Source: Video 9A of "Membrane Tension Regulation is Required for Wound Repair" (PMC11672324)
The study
The authors use a two-photon laser to make small wounds in the plasma membrane of cultured primary human umbilical vein endothelial cells (HUVEC), film the response, and test what membrane tension, exocytosis and endocytosis do in it.

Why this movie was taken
It is part of a comparison of cells grown on collagen-coated polyacrylamide gels of different stiffness (0.2 kPa soft, 20 kPa stiff), used as a way to vary membrane tension. This cell is on a 20 kPa stiff gel. Magenta is FM4-64, a membrane-impermeable dye in the medium: weakly fluorescent on the outer membrane, brighter when it enters an injured cell and binds internal membranes. The red circle and red triangle mark the laser target (about 2.5 µm²); white arrows are the authors' annotations. Single confocal channel, one panel, frames 1.31 s apart. The printed clock runs from -2 s to 2 min, with wounding at 0. Scale bar 10 µm.

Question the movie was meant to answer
After a laser wound to a cell on a stiff gel, where does FM4-64 signal change, how far does any change extend, and does it stop during the recording?

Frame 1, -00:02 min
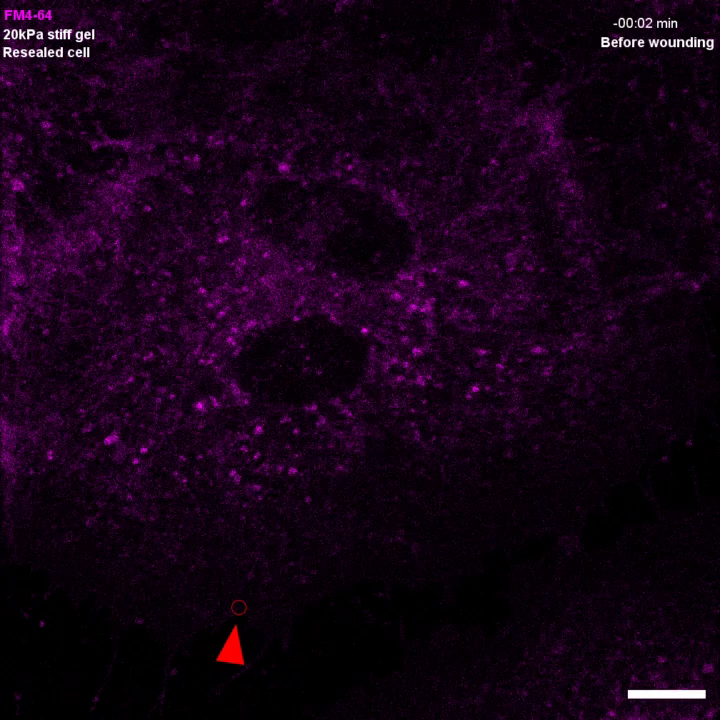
This HUVEC is intact at rest, its plasma membrane still keeping FM4-64 out of the cytoplasm. The dye can insert into the outer leaflet but cannot cross the bilayer, so the faint haze is probably mostly surface membrane. The bright puncta clustered around the nuclei are probably endosomes that took up dye-labelled membrane by ordinary endocytosis, which requires no wound. Two ovals exclude the dye, as nuclei do. Without a clear border between them, I can't tell whether this is one binucleate cell or two closely apposed cells.

The laser target sits in the thin, organelle-poor periphery near the cell's free edge, well away from the nearer nucleus, and shows no local signal yet. A breach there should let in dye and calcium. Dye would then light up internal membranes such as the ER, so its spread reports how long the hole stays open. In other cells, calcium entry triggers repair through exocytosis, endocytosis and cortical remodelling. A stiff substrate typically promotes spreading and contractility, probably raising membrane tension, which tends to pull a hole open and oppose closure. The experiment asks whether this cell can reseal against that load; the authors label it as resealed, but the frames to come must show that.

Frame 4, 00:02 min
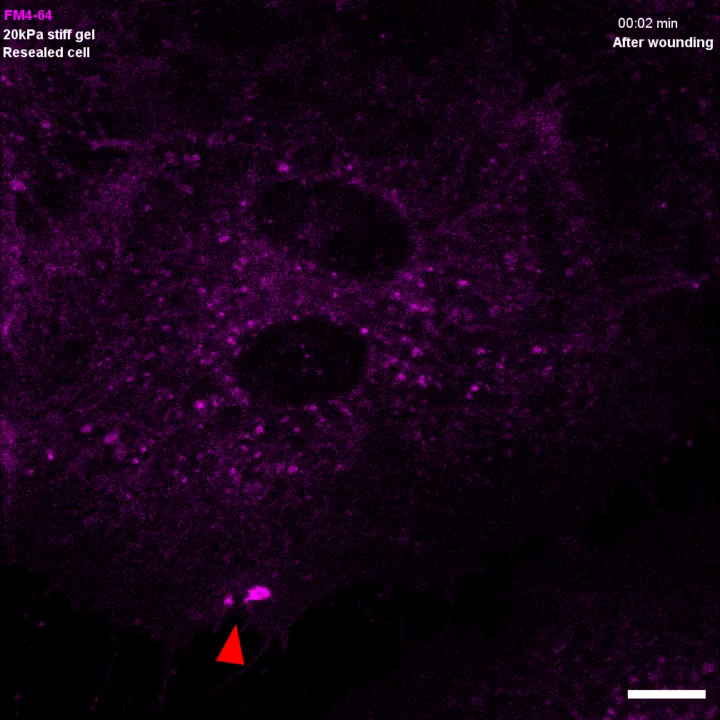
The laser has breached the plasma membrane, and FM4-64 is entering the cytoplasm as well as binding membrane at the wound. A bright patch a few micrometres long appears beside the target within about a second of wounding. By 2 s it has separated into a small punctum and a larger blob about 3 µm across, flanking a dark gap close to the target. The split may mean that torn membrane is retracting or that stained vesicles are clustering at the rim, but laser-crumpled membrane could also look like this.

A weaker, graded rise already reaches well beyond the rim. By 2 s the cytoplasm is about 40–50% brighter out to 18 µm inward, about 30% brighter at 20 µm, and unchanged beyond 26 µm or in the neighbouring cell. Dye is therefore probably diffusing in through the hole and lighting up ER and small organelles on the way. Both nuclei stay dark. Calcium has presumably entered by the same route, but no marker reports it, and resealing can't be judged yet.

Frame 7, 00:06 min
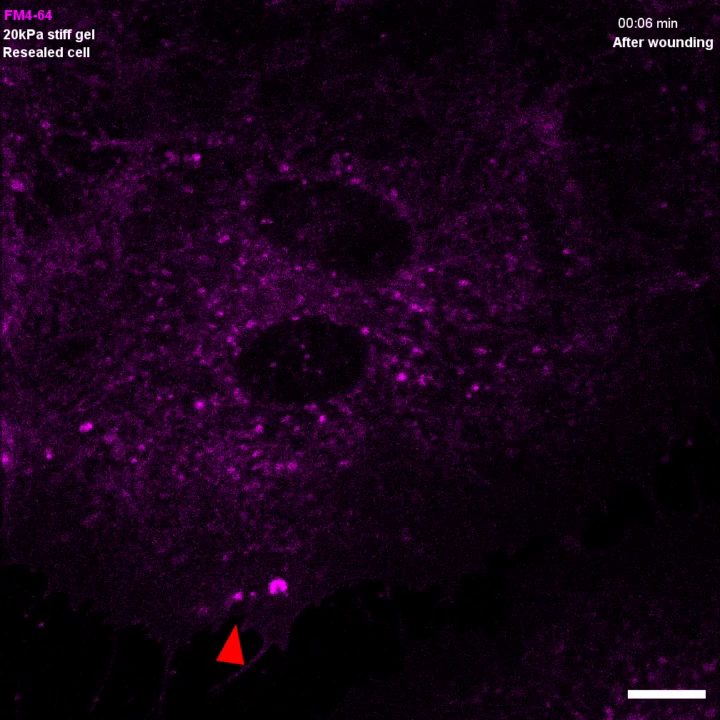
Dye keeps pouring into the cell while the torn membrane at the breach reorganises. By 6 s the cytoplasm is roughly 60–80% brighter than before wounding out to about 22 µm inward, a third brighter near 24 µm and a fifth brighter near 28 µm. This falling gradient, with the far side of the cell and the neighbour unchanged, fits FM4-64 diffusing from one open hole and being caught by internal membranes. The lower nucleus, which lies in its path, becomes slightly hazier, though it is still darker than its surroundings; the upper nucleus does not. The hole is therefore probably still open.

Over the same 4 s the irregular blob rounds up into a notched ring roughly 2.5 µm across, travels nearly 3 µm along and slightly inward from the cell edge, and leaves a small punctum behind. The original punctum shifts the same way by about 1 µm. The ring could be torn membrane curling or swollen organelles fusing around a lumen. The shared direction suggests recoil or cortical pull, though FM4-64 reports neither force nor actin.

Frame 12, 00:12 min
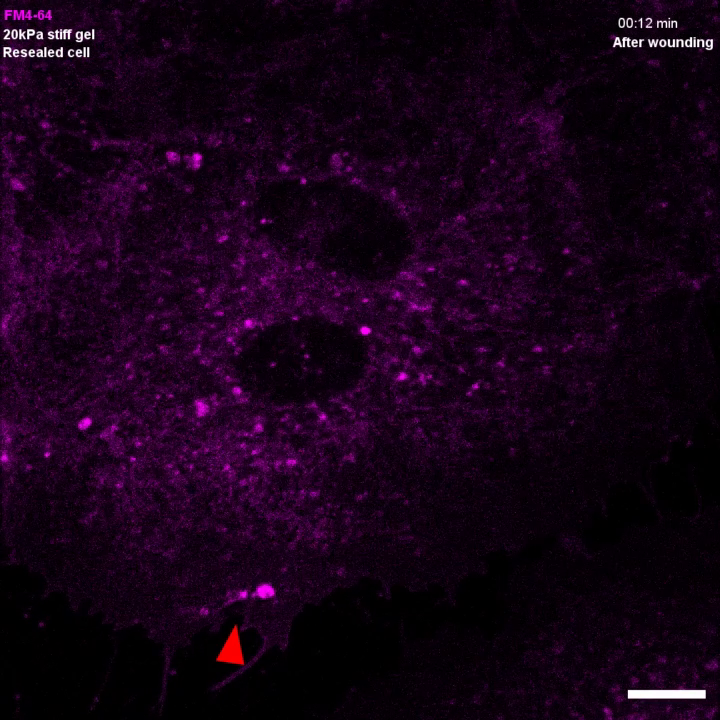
FM4-64 is still entering, and the wound-edge membrane behaves as a mechanically linked unit under load. By 12 s the cytoplasm 9–15 µm from the breach is about twice as bright as before wounding, and the rise now reaches about 35 µm, always weaker with distance. The retraction fibre rooted in the wounded margin brightens while one just outside it does not, so dye spreading within membranes connected to the wound explains this better than a focus change.

The ring and its smaller puncta drift another 2–3 µm along the edge until about 9 s, then spring back 2–3 µm in a single frame. This slow-out, fast-back motion suggests elastic recoil after an attachment slipped or tore. Meanwhile the organelle-rich cytoplasm begins to slide toward the nuclei, by about half a micrometre, perhaps as the cortex contracts.

Puncta on the far side of the cell, beyond the dye gradient, also brighten abruptly. In HUVEC, wound calcium triggers late endosome and lysosome exocytosis both near and far from the wound (PMC10161044), which would open such vesicles to external dye; no marker tests that here.

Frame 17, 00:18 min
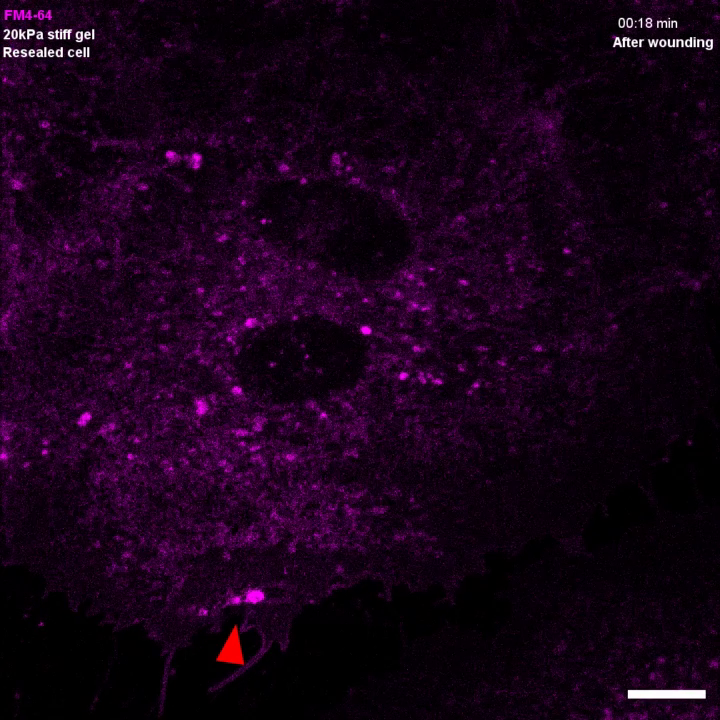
Dye entry is slowing deep in the cell, while stained membrane starts to build up behind the wounded margin. Cytoplasm more than 15 µm from the breach now barely gains FM4-64, but the zone 9–12 µm inward climbs from about twice to nearly three times its pre-wound brightness and takes on a mottled, band-like texture. Membranes could be gathering there, or ER and small organelles there could be binding most of the dye still arriving. The strip between this zone and the wound stays smoother, at about twice its starting haze, perhaps because this thin edge holds little internal membrane.

The organelles inward of the band keep sliding toward the nuclei, about 1 µm since wounding, and the lower nucleus moves about half as far, while the neighbouring cell and the retraction fibres hold still. The cell body is therefore being drawn away from the wounded edge, probably by calcium-driven cortical contraction, although no actin or myosin marker shows this.

At the breach, the compacted ring stays bright and creeps back toward the target by just over 1 µm, in keeping with relaxation after the snap. Total staining is still rising, so closure is not shown.

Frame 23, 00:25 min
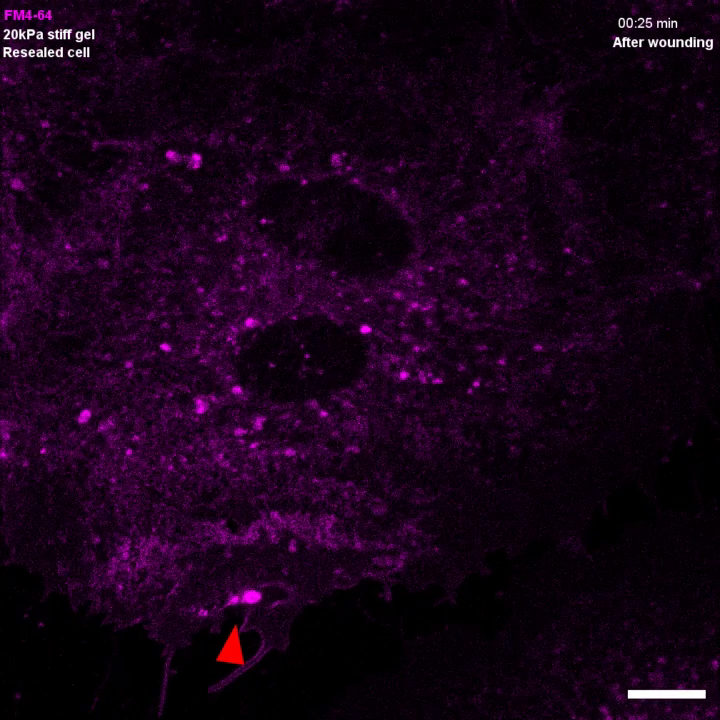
Dye entry reaches its limit at about 24 s, when the cell's overall FM4-64 signal stops rising. In HUVEC, such a plateau is the usual sign that the membrane has resealed (PMC10161044), so the cell body has probably cut itself off from the dye by now, although the closure itself cannot be seen.

The stain also becomes redistributed. The ragged band about 8–12 µm inward of the breach sharpens to roughly three and a half times its pre-wound brightness, and a finely textured patch brightens beside it, nearer the cell edge. The inner border of the band does not advance, while cytoplasm just beyond it dims and its organelles slide further toward the nuclei, by about 1.4 µm since wounding. The cell body thus seems to be withdrawing from a fixed membrane boundary. Vesicles may be fusing or stacking there, or membranes may simply be trapped behind cortical actin; FM4-64 cannot tell these apart.

The compacted wound membrane creeps back by less than 0.5 µm, with a fine loop beside it. The lower nucleus is hazier than before wounding but no longer brightening, and the upper nucleus is unchanged.

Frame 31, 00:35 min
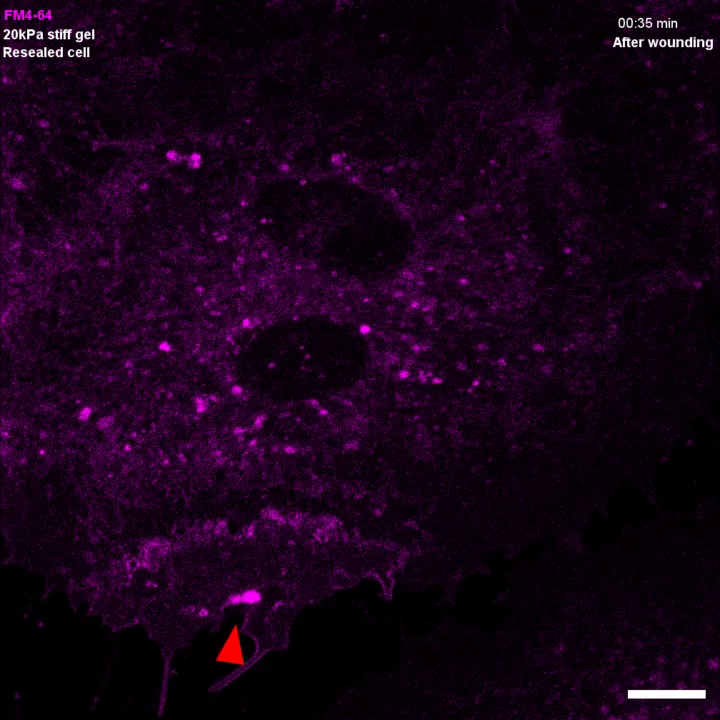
The cell is losing stain rather than gaining it, and the band behind the wound is condensing into an arc. Excess FM4-64 signal in the wounded half falls by nearly a fifth in these 10 s, so no new wave of dye is entering. The ragged band and the textured patch narrow into one continuous arc, roughly 35 µm long. The arc gets about a fifth brighter over its crest even as the zone as a whole loses signal, so membrane is probably being compacted there while some clears from the wound-facing side. Its inner border stays put.

Cytoplasm just inward darkens quickly as organelles slide further toward the nuclei, about 1.7 µm in total, which opens a dim gap behind the arc. The retraction fibre and cell-edge outline of the wounded margin keep brightening, but a fibre just outside it does not. This favours a dye-accessible margin over a focus change.

The wound-edge membrane holds its position as one elongated clump, perhaps fused vesicles or torn membrane compacted as a plug, and the satellite punctum beside it shows a tiny ring-like profile. The haze over the lower nucleus begins to fade. Bleaching could mask a slow leak, but unwounded regions barely dim.

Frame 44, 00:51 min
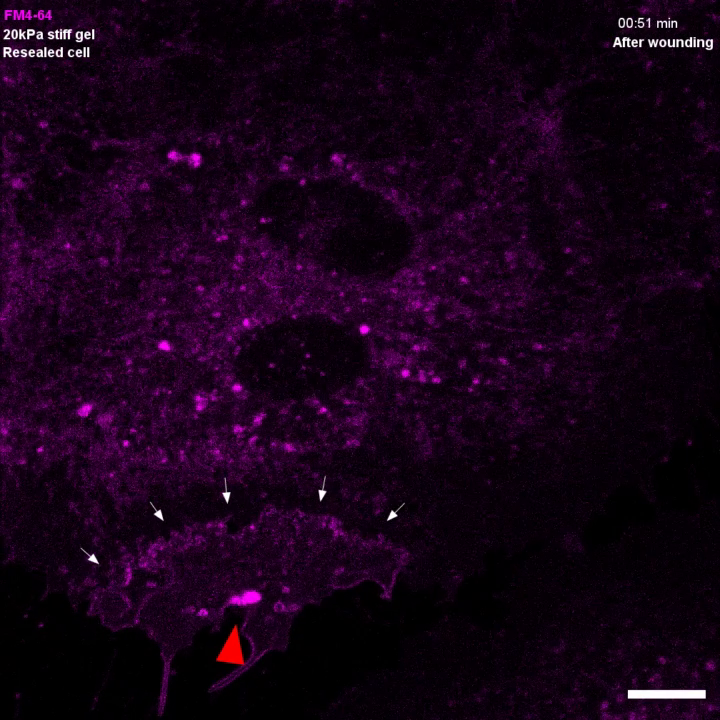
The cell now appears divided at a stable membrane boundary, with the wounded margin on one side and the nuclei on the other. The FM4-64-labelled arc thins into a beaded line about 40 µm long and just over 1 µm thick at its crest, now marked by the authors. It bows inward and nearly reaches the free edge on both flanks, with its crest about 11 µm from the wound clump. Organelles stop withdrawing at about 45 s over most of the front, some 2 µm closer to the nuclei, and the gap they leave behind the arc falls to its pre-wound darkness.

The margin keeps a smooth haze about twice its pre-wound level. Dye on both leaflets of its membranes would give roughly that, as expected if the margin was, or still is, open. Vesicles may have fused into a partition, but no vesicle or actin marker tests this.

A small ring on the crest disappears, and a round profile about 4 µm across becomes clear near one end of the arc, perhaps a bleb or large vacuole. Overall signal is steady from about 43 s. Dye went well past this line earlier, so the arc marks where lasting change is held, not the farthest reach of entry.

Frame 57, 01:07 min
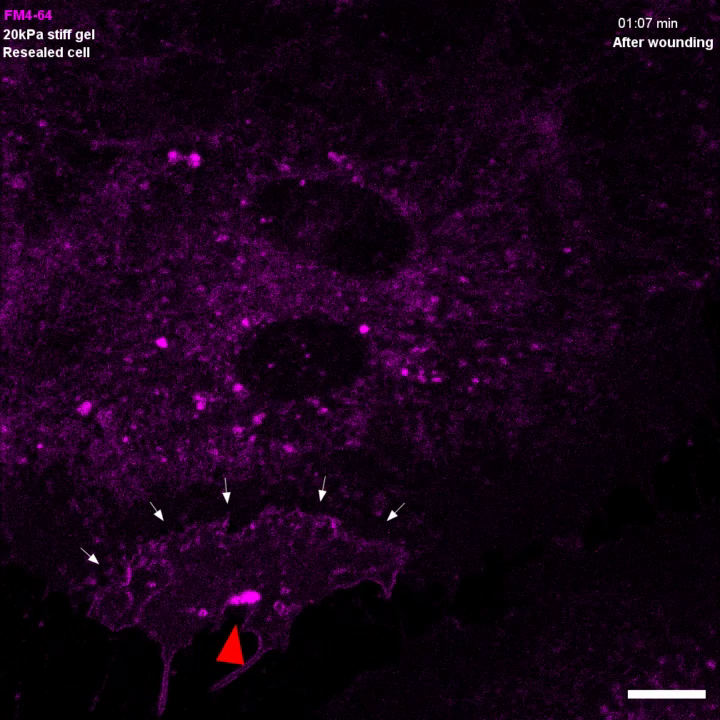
The cell is holding the boundary behind the wound and slowly tidying it, not extending it. The arc's crest stays about 11 µm from the wound clump, and no FM4-64 signal advances past it. Its scattered beads thin out and the line becomes finer, especially over the crest, while a small indentation on its path persists. Vesicles could be fusing into a continuous membrane or simply leaving; the dye cannot distinguish these, and the indentation leaves continuity unproven.

At one end, the mottled patch opens into a beaded loop around a dark interior, while the round profile beside it holds its shape, suggesting vacuole-like compartments or membrane folds still remodelling. The clump stays fixed, while a nearby small ring becomes clearer.

Steady staining favours a functional barrier that leaves the damaged margin outside. The margin was dimmer than the cytoplasm behind it before wounding and has kept about twice that haze, so a difference in cell thickness alone does not explain the contrast. Even so, dye trapped in its membranes would persist if the margin had also resealed, and physical separation remains an inference.

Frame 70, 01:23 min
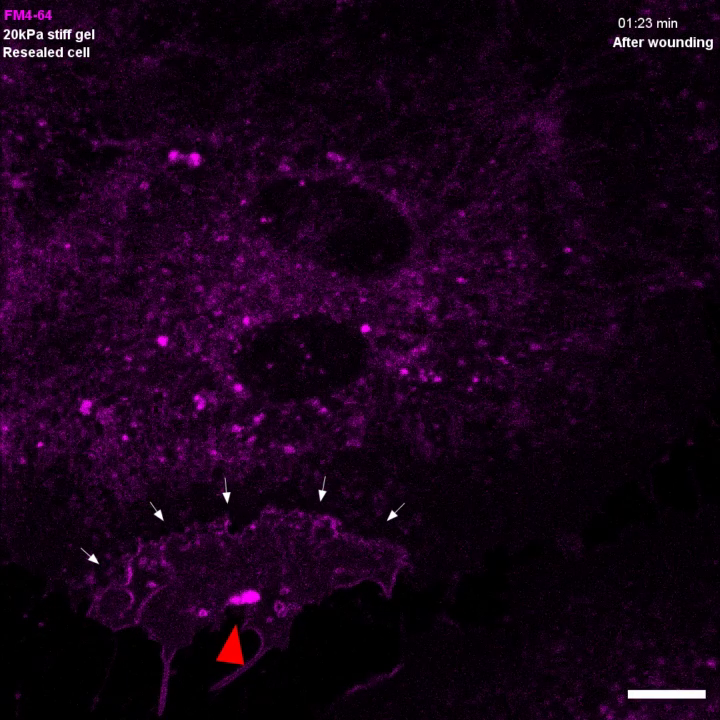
The cell holds its boundary while membrane along it rearranges into hollow outlines. The arc's crest stays about 11 µm from the wound clump, and FM4-64 still does not advance past it. A hollow profile about 3 µm across becomes distinct on the crest, open or thin on its wound-facing side, and the beaded patch at one end clears into smoother curved lines; the round profile there, about 4 µm across, keeps its size. FM4-64 fluoresces in membrane but little in water, so hollow outlines fit large vacuoles made by vesicle fusion or by macropinocytosis of dye-labelled surface. Folds or blebs cut in cross-section would look similar, and the open side of the crest profile suits a fold. Neither exocytosis nor endocytosis is marked.

The indentation in the arc persists, so a continuous partition remains unproven. The wound clump stays put, and the haze over the lower nucleus has faded most of the way back toward its earlier level. This extends the steady state beyond a minute after wounding and favours an effective barrier between the cell body and the outside.

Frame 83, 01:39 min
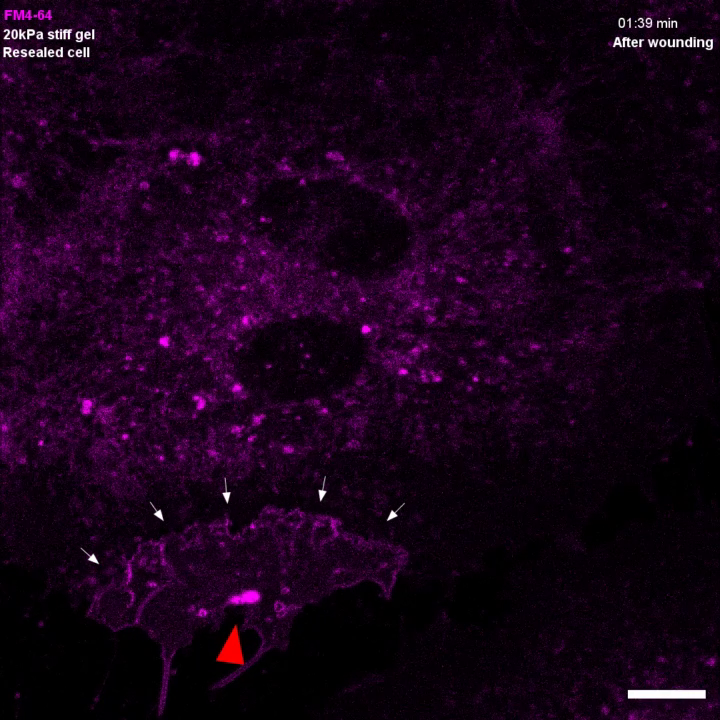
The cell is still holding its boundary, while the membrane along it keeps rearranging on a small scale. The arc's crest remains about 11 µm from the wound clump with no FM4-64 front beyond it. The hollow profile on the crest loses its clean outline, and smaller loops and scallops become clearer beside it and further along the arc. Vacuoles may be fusing with or opening into neighbouring membrane, but folds changing shape would look the same, so the vacuole reading remains uncertain.

The margin outside the arc keeps its haze, and the retraction fibre attached to it stays several times brighter than before wounding, while a fibre just beyond the margin never brightened. The margin and its fibres therefore behave as one dye-stained compartment, distinct from the rest of the cell edge.

Perinuclear puncta show only small flickers, and overall staining neither rises nor falls. Over 90 s after wounding, this supports little or no continuing dye entry behind the arc. The indentation persists, however, and the original hole's closure is still not directly shown.

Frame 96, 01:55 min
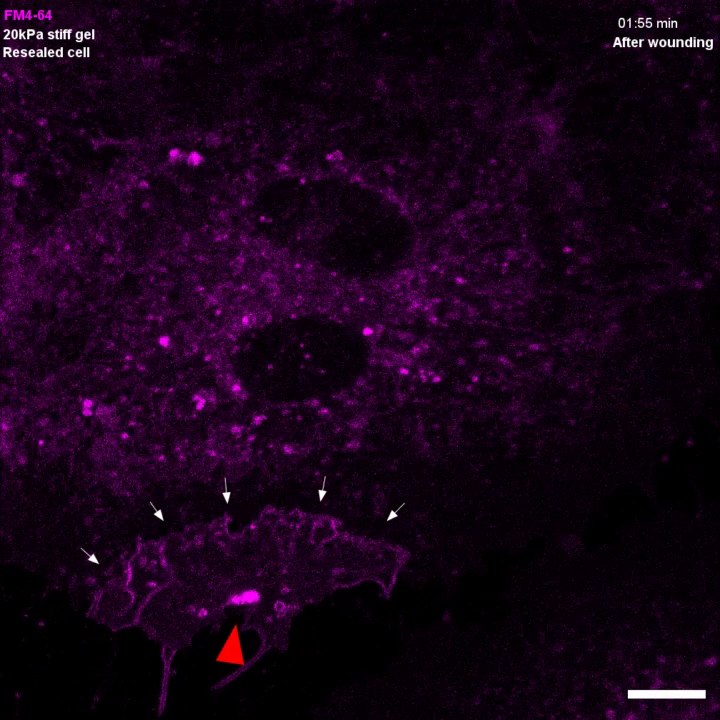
The cell is keeping its new boundary nearly two minutes after wounding, and only local membrane remodelling continues. The arc's crest stays about 11 µm from the wound clump, and no FM4-64 front crosses into the cytoplasm behind it. The indentation becomes a rounder, cup-like notch, while loops along the crest and at one end of the arc keep changing shape. Membrane folding, vesicle fusion or vacuole opening could each produce this, and FM4-64 can't separate them.

The wound clump barely moves. Both nuclei remain darker than the surrounding cytoplasm, apart from small, steady puncta within the lower one's outline, probably vesicles above or below it or folds of its envelope.

Taken together, dye entry was over by roughly 24 s, the arc's inner border was already in place by then, and the pattern has been steady since about 50 s. This favours a barrier that spares the cell body and leaves the damaged margin outside it, although sealing of the hole itself could also have stopped the dye. Without volume imaging or vesicle markers, a sealed partition remains an inference.

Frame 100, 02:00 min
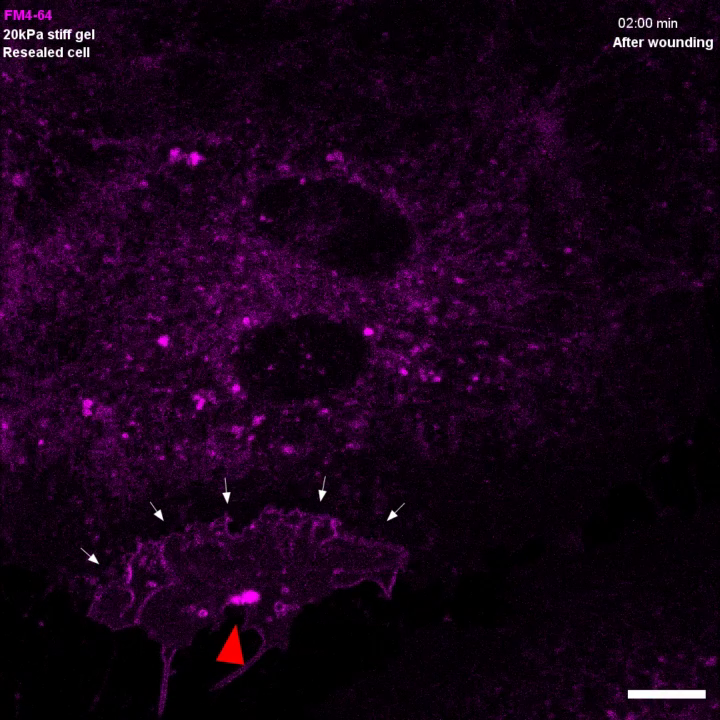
The cell ends the recording with its boundary holding and no sign of renewed FM4-64 entry. Over these last five seconds the arc's crest stays about 11 µm from the wound clump, the gap just inward stays darker than it was before wounding, and the perinuclear puncta and nuclei change no more than frame-to-frame flicker. Only the loops and scallops along the arc still shift slightly; the notch persists, and the clump and its small ringed neighbours stay in place.

The margin outside the arc remains spread and attached to its retraction fibres, so the cell has not shed or retracted it. If that margin is still open, dye could reach the inner leaflet and small membranes there, helping explain why its haze ends sharply at the arc.

Overall staining has not risen for over 90 s, most simply because a new barrier closed behind the wound. Fused vesicles are one possible source, but in earlier HUVEC work no organelle was seen gathering at the laser wound as a patch, and early endosomes instead fused with the plasma membrane nearby (PMC10161044). Neither the barrier's composition nor its complete seal is shown here.

